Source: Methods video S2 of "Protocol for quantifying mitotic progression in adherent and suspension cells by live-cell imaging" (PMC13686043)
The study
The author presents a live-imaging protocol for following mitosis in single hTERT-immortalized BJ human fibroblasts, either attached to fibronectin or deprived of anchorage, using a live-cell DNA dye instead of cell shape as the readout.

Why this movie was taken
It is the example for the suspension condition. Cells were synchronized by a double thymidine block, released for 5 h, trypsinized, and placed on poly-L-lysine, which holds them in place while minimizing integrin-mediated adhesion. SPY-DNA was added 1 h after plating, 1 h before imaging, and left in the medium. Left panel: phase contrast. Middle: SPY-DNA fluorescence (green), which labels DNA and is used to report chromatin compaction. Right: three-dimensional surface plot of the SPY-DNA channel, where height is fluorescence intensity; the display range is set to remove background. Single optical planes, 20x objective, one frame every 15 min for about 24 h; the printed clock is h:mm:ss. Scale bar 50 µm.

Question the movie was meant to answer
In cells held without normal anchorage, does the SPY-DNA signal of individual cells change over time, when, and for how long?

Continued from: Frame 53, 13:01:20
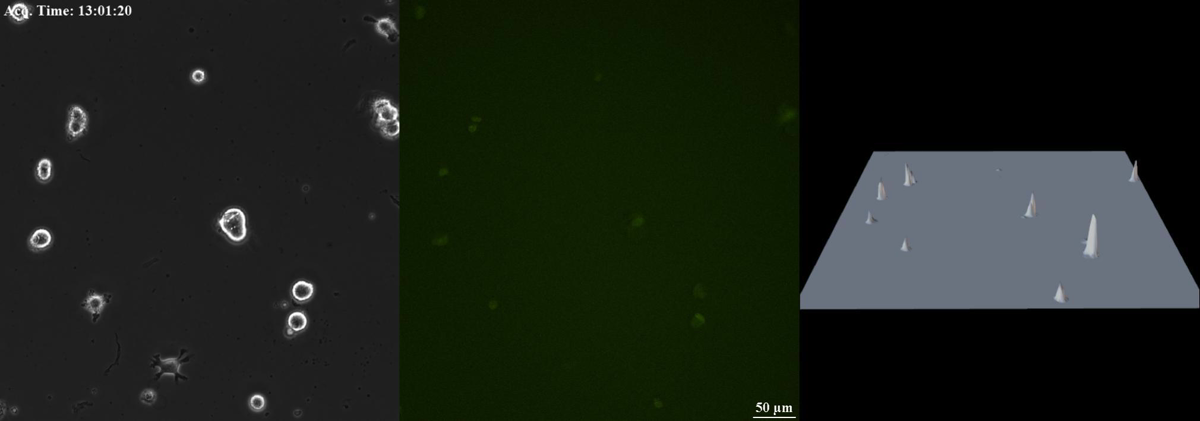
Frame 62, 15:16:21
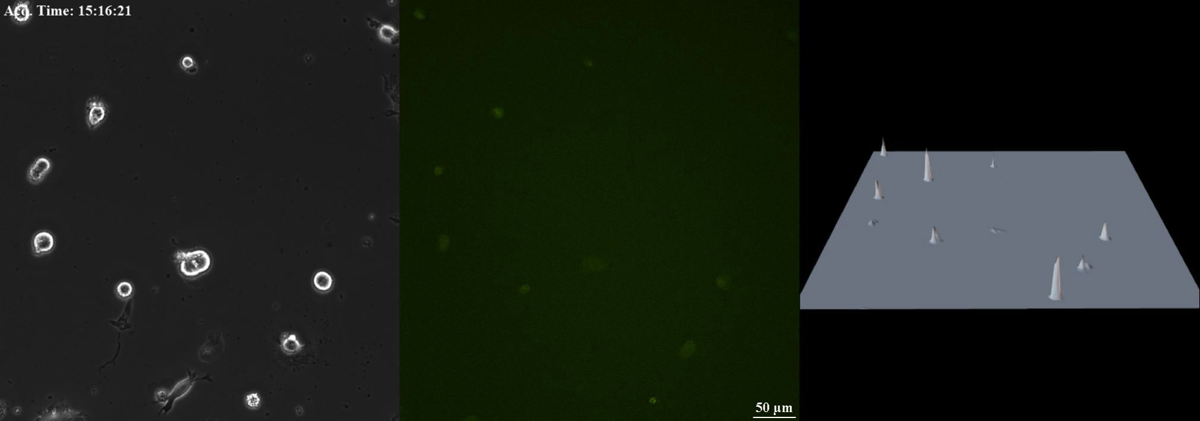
The fibroblasts keep trading adhesion for contraction, and SPY-DNA mostly falls when they deform. The former teardrop, now the lower of two neighbours at the lower right and bearer of the tallest lasting peak, elongates at 14:31, then protrudes and roughens as its signal drops by over a third to a low, broad patch, still single. That change favours an interphase nucleus altering thickness or focus over condensed chromosomes, and it weakens prolonged mitotic arrest in this cell.

The ragged upper cell does the opposite: its two DNA spots persist through repeated lobing, draw close by 15:01, and become one tall peak by 15:16 as it compacts. Two nuclei overlapping is likeliest; convergence is the reverse of segregation, though new condensation remains possible.

The large joined body with phase-bright material holds its peak until 15:01, then abruptly shifts, blebs and nearly loses it, probably by reorienting its nuclei. The small round cell near the bottom brightens as its surface roughens, so early death or condensation is worth watching.

The right-edge cluster largely leaves view by 13:31, unresolved. A lower-left cell stays spread, often spindle-shaped, showing more durable adhesion; by 15:16 one tip lies against the pale remnant of the cell that ruptured near 5:16.

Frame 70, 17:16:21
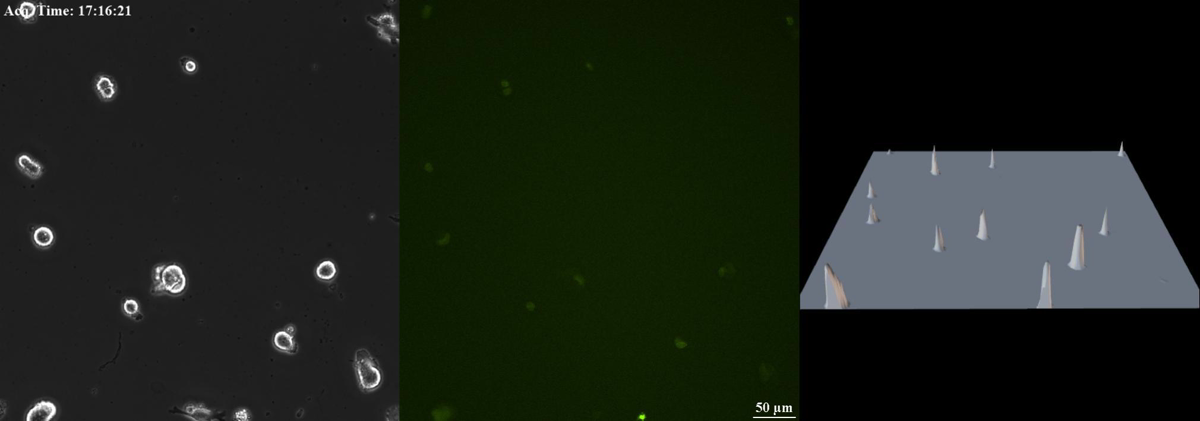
The strongest SPY-DNA signal now marks probable cell death rather than mitosis. The small cell near the bottom, roughened at 15:16, brightens about sevenfold between 15:01 and 16:01 as it becomes a granular body at the field edge, and its signal stays very bright and compact. Pyknotic chromatin fits this better than mitotic chromosomes. The spread lower-left cell, with the pale remnant pressed against it from 15:31, crawls toward this body and nearly reaches it by 17:16.

The ragged upper cell's tall peak collapses within 15 minutes, then partly returns as two spots, so two overlapping nuclei fit better than condensation. Likewise, the former teardrop regains a tall peak as it retracts its spread edges and rounds, while the large joined body recovers its peak over about 90 minutes despite renewed blebbing, as reorienting nuclei would. The joined right-hand pair again shows two clear DNA masses in one outline.

At the lower left, two more existing cells join. One is spread beside a round one at 16:01; both are round, touching and each with its own DNA peak at 16:31, and by 17:01 they form one elongated mass holding both. At 16:31 alone they would pass for daughters, but their order of events is the reverse of division.

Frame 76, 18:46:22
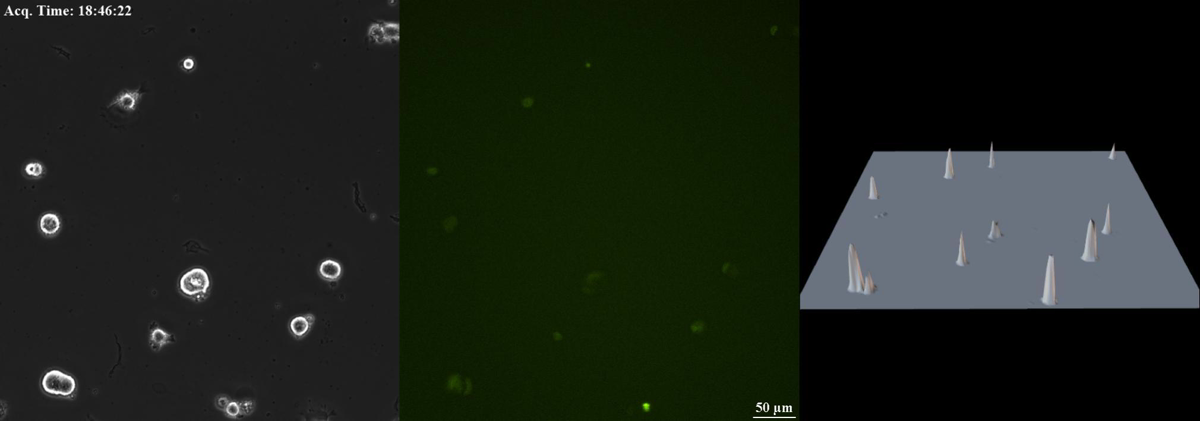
The fibroblasts still cycle between adhesion and contraction, and one gives a clean shape test. The small cell beneath the large joined body loses its SPY-DNA peak as it flattens into a star by 17:46, then regains it as it contracts to a sphere between 18:16 and 18:31, as an interphase nucleus thinning and thickening would.

Two cells break that rule. The left round cell loses nearly half its signal by 18:01 while still round, flattens only briefly at 18:31, and stays dim after re-rounding, so nuclear position or focus probably matters too. The ragged upper cell's two spots merge into one peak that survives partial spreading at 18:46; overlapping nuclei remain likelier than condensation.

The joined lower-left cells become one smooth body with a shallow waist by 18:46, close in size to their combined volumes, and keep two unequal DNA masses side by side. They are two cells' nuclei brought together rather than products of cytokinesis.

The spread cell near the bottom reaches the dead body by 17:31 and crawls over it. The body is briefly out of view at 18:01, then reappears as bright as before, now within or against this living cell and beside the pale remnant it already carried. The cell has probably gathered two corpses, by sticking to or engulfing them.

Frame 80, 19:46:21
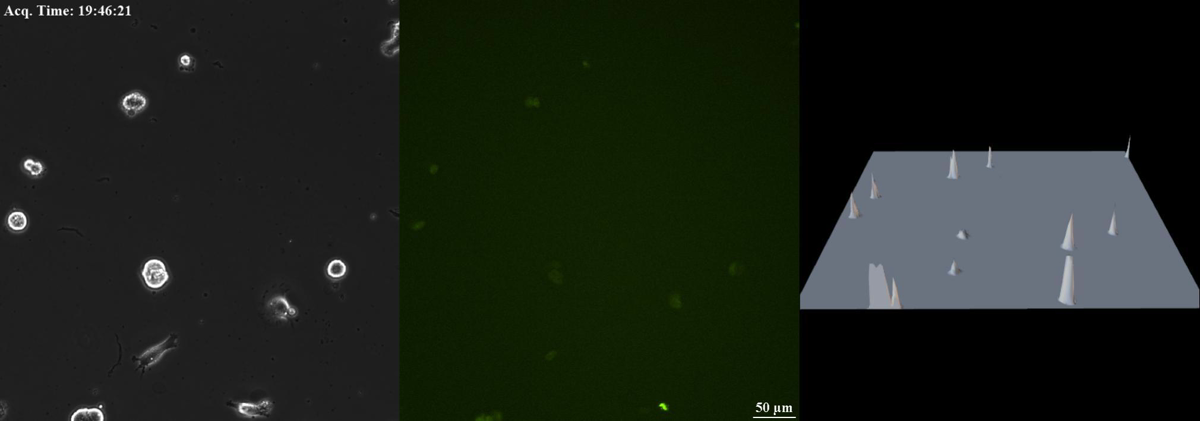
The small fibroblast beneath the large joined body finds its most organised adhesion yet: it flattens by 19:01, then polarises into a spiky-ended spindle and stays spread through 19:46. Its SPY-DNA stays low throughout, as a flattened interphase nucleus would. The left round cell does the reverse, regaining its peak from 19:16 without visibly changing shape. Its broad, dim disc becomes a narrow, brighter streak, which suits a flat nucleus turning edge-on better than condensation.

The living cell near the bottom that picked up the dead body spreads spikes at 19:01 and elongates by 19:46, and the compact, very bright chromatin moves with it without dimming. An attached or engulfed pyknotic body therefore still fits; the carrier itself is not dying.

The joined lower-left body loses its waist by 19:01 while keeping two DNA masses, then becomes cropped. At the upper left, the body formed by the small pair becomes two-lobed, compacts, then lobes again, with a strong DNA spot in one lobe and a faint one in the other. Two cells tightly joined, loosening and tightening, fit better than division.

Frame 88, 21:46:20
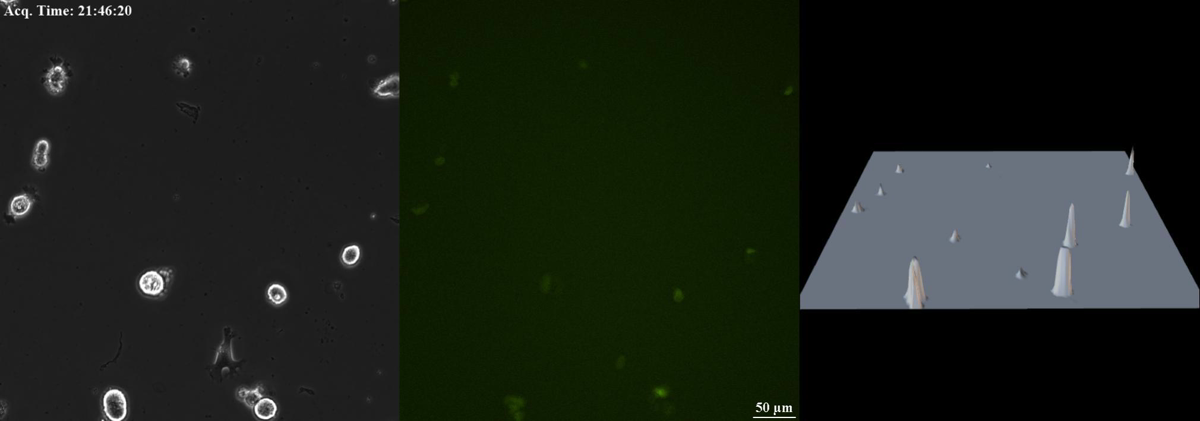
Several fibroblasts renew adhesion, and one repeats the shape rule cleanly. The former teardrop, spread to 20:46, contracts into a compact sphere by 21:01, and its SPY-DNA signal about doubles, from low and broad while flat to tall and compact. One nucleus thinning and thickening explains this better than condensation, and shows a spread-capable interphase cell rather than one arrested in mitosis. The small upper cell follows the same pattern, losing its peak as it flattens by 21:46.

The left round cell sends out thin, dark protrusions by 20:31 while its body stays rounded, probably because cortical tension resists full spreading. The joined upper-left pair keeps a two-lobed outline with a softening waist; its DNA is one strong spot, with a faint second one in the other lobe. Back in view, the joined lower-left body is one smooth oval with broad, partly double DNA signal, as two neighbouring nuclei would give.

At 21:46 a round cell stands beside the ragged carrier at the brightest chromatin. It carries its own faint nucleus, and a spread body was already at the field edge there from 20:31, so it is an arriving neighbour, not a daughter. The bright chromatin now looks broader and dimmer, from breakdown of the corpse or a change in focus.

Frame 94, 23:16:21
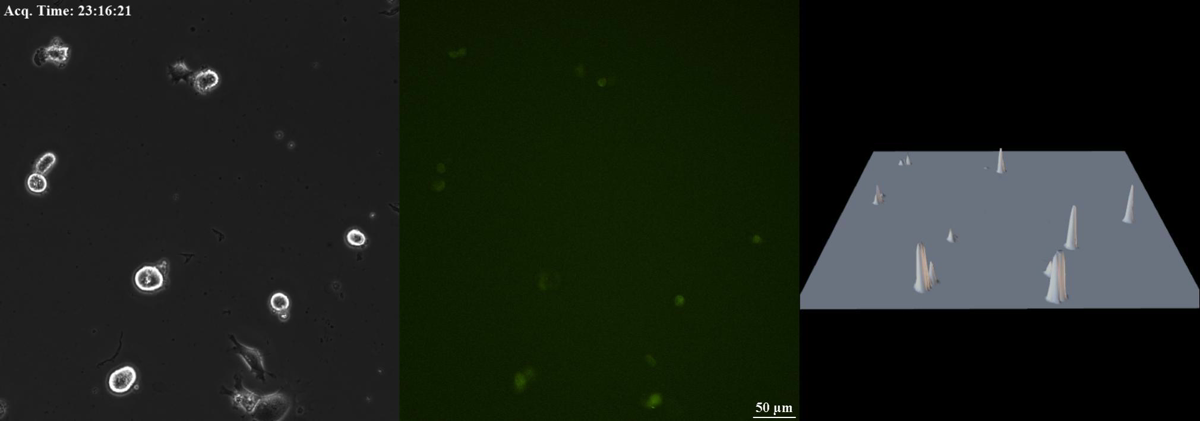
The fibroblasts still switch between adhesion and contraction after 23 hours, and none visibly divides in this interval. At the brightest chromatin, the round neighbour beside the ragged carrier has flattened into a broad sheet by 22:31 and stays spread, yet the tall SPY-DNA peak persists where the two meet. Dead chromatin held in or against living cells fits better than mitosis.

The joined lower-left body stays one smooth oval while its DNA resolves into two neighbouring peaks by 22:31. With no furrow, and with two cells seen joining here at about 17:00, these are most simply their two nuclei, still distinct after more than five hours.

The upper-right cell rounds up, crosses much of the field and touches the small spread cell by 23:16. Probably it drifts, weakly held. Its peak jumps at 22:46, then drops while it stays round, suggesting nuclear rotation or focus; 15-minute sampling cannot exclude brief condensation.

The left round cell spreads, then re-rounds against the joined upper-left pair at 23:16. They look like daughters but were already separate.

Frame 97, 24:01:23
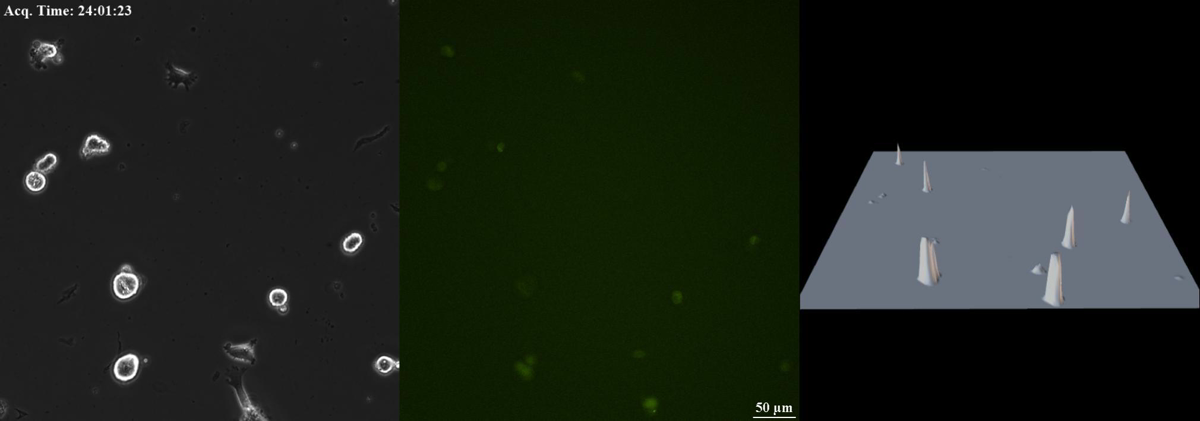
After 24 hours the weakly held fibroblasts still deform and contract, and no cell has separated into two daughters in view. The wandering upper cell leaves the small spread cell it touched and travels roughly 145 µm in 45 minutes, with blebs scalloping its edge. That is fast for fibroblast crawling, so it is probably drifting or rolling, and the contact was not lasting adhesion. Its single SPY-DNA peak travels with it.

The large joined body with phase-bright material raises its peak by 23:31, then loses it by 24:01 while still rounded, so nuclear rotation or focus is likelier than mitosis. The joined lower-left body's double signal blurs together at 23:31 and resolves into two peaks again by 23:46, without a furrow, as two nuclei shifting past each other would. The broad sheet near the brightest chromatin retracts to a narrow process, yet that peak persists.

SPY-DNA therefore does change within individual cells, from minutes to hours, but here most changes follow shape and nuclear position. The one sequence resembling mitosis, at the right edge from 3:46 to 5:31, ended without separation. Brief or cropped mitoses, or arrest without division, remain possible.

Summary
These fibroblasts normally use integrin adhesion to spread and to support cell-cycle progression. On poly-L-lysine they began rounded, with almost no SPY-DNA signal (0:01). From 3:31 some flattened, grew spikes, then pulled back into spheres, often within an hour, so adhesion is reduced here, not absent. Later some adhesions lasted longer, such as a polarised spindle at 19:46, but cells still rounded, blebbed and drifted at 24:01.

SPY-DNA rose across the population: several weak peaks by 5:01, taller ones by 9:46 and about ten by 17:16, probably through continued dye uptake. Many single-cell peaks fell as cells flattened and returned as they rounded, as interphase nuclei changing thickness or focus would.

Cells also came together. At least three touching pairs became single outlines holding two DNA masses or the combined volume of both, and a fourth small pair combined its volume. Living cells carried off dead ones. One cell lost its phase-bright rim near 5:16 and another became pyknotic near 15:30. Joining, death, uptake and drift all explain why fewer bodies remained at the end.

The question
Partly. SPY-DNA clearly changes in individual cells (compare 0:01, 5:01, 9:46, 17:16). Some changes take 15–30 minutes, as in the upper-right cell from 7:46 to 8:16; others persist, as in the former teardrop, single and bright from 3:01 to the end while still dimming when it spread.

The best mitotic candidate is the right-edge cell: its DNA sharpens at 3:46, forms a turning bar, splits at 5:01, and two lobes each hold DNA by 5:16, about 90 minutes in all. The lobes never separate and share one outline by 7:16. This signal is faint and below the surface plot's cut-off, so I call it probable. In the adherent companion movie, two mitotic cells I followed rounded, brightened within one frame and stayed bright for about 2 and 4 hours. No suspended cell gave so clear a rise and fall, so the movie does not establish a typical mitotic timing. The plot also exaggerates changes near its cut-off. A related DNA dye can arrest cells in G2 [PMC5962532], although adherent cells here did enter mitosis with the dye.

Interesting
1. The right-edge cell (3:46–7:16) probably segregated its DNA and furrowed, then regressed. Detached BJ fibroblasts in other work do not complete cytokinesis [PMC6702736]. I have moderate confidence; a bleb carrying part of a nucleus is possible. Test with histone and membrane markers, z-stacks and midbody staining.

2. Touching cells joined: the large and central cells (9:01–13:01), the right-hand pair (9:16–10:31), the small pair (10:01–11:31) and the lower-left pair (16:31–17:01). I am confident that they joined, unsure whether by compaction, entosis or fusion; in epithelial cells, entosis is typically triggered by loss of matrix adhesion [PMC5505699]. A still image could mistake these for division products. Test with mixed, differently labelled cells and ROCK inhibition.

3. Living fibroblasts gathered dead bodies: the large cell from 5:31, the central cell from 8:31 and a crawling lower cell from 15:31 to 18:16. Phase-bright inclusions followed in the first two. Uptake is likely but surface sticking is not excluded. Test with a pH-sensitive corpse label and LysoTracker.

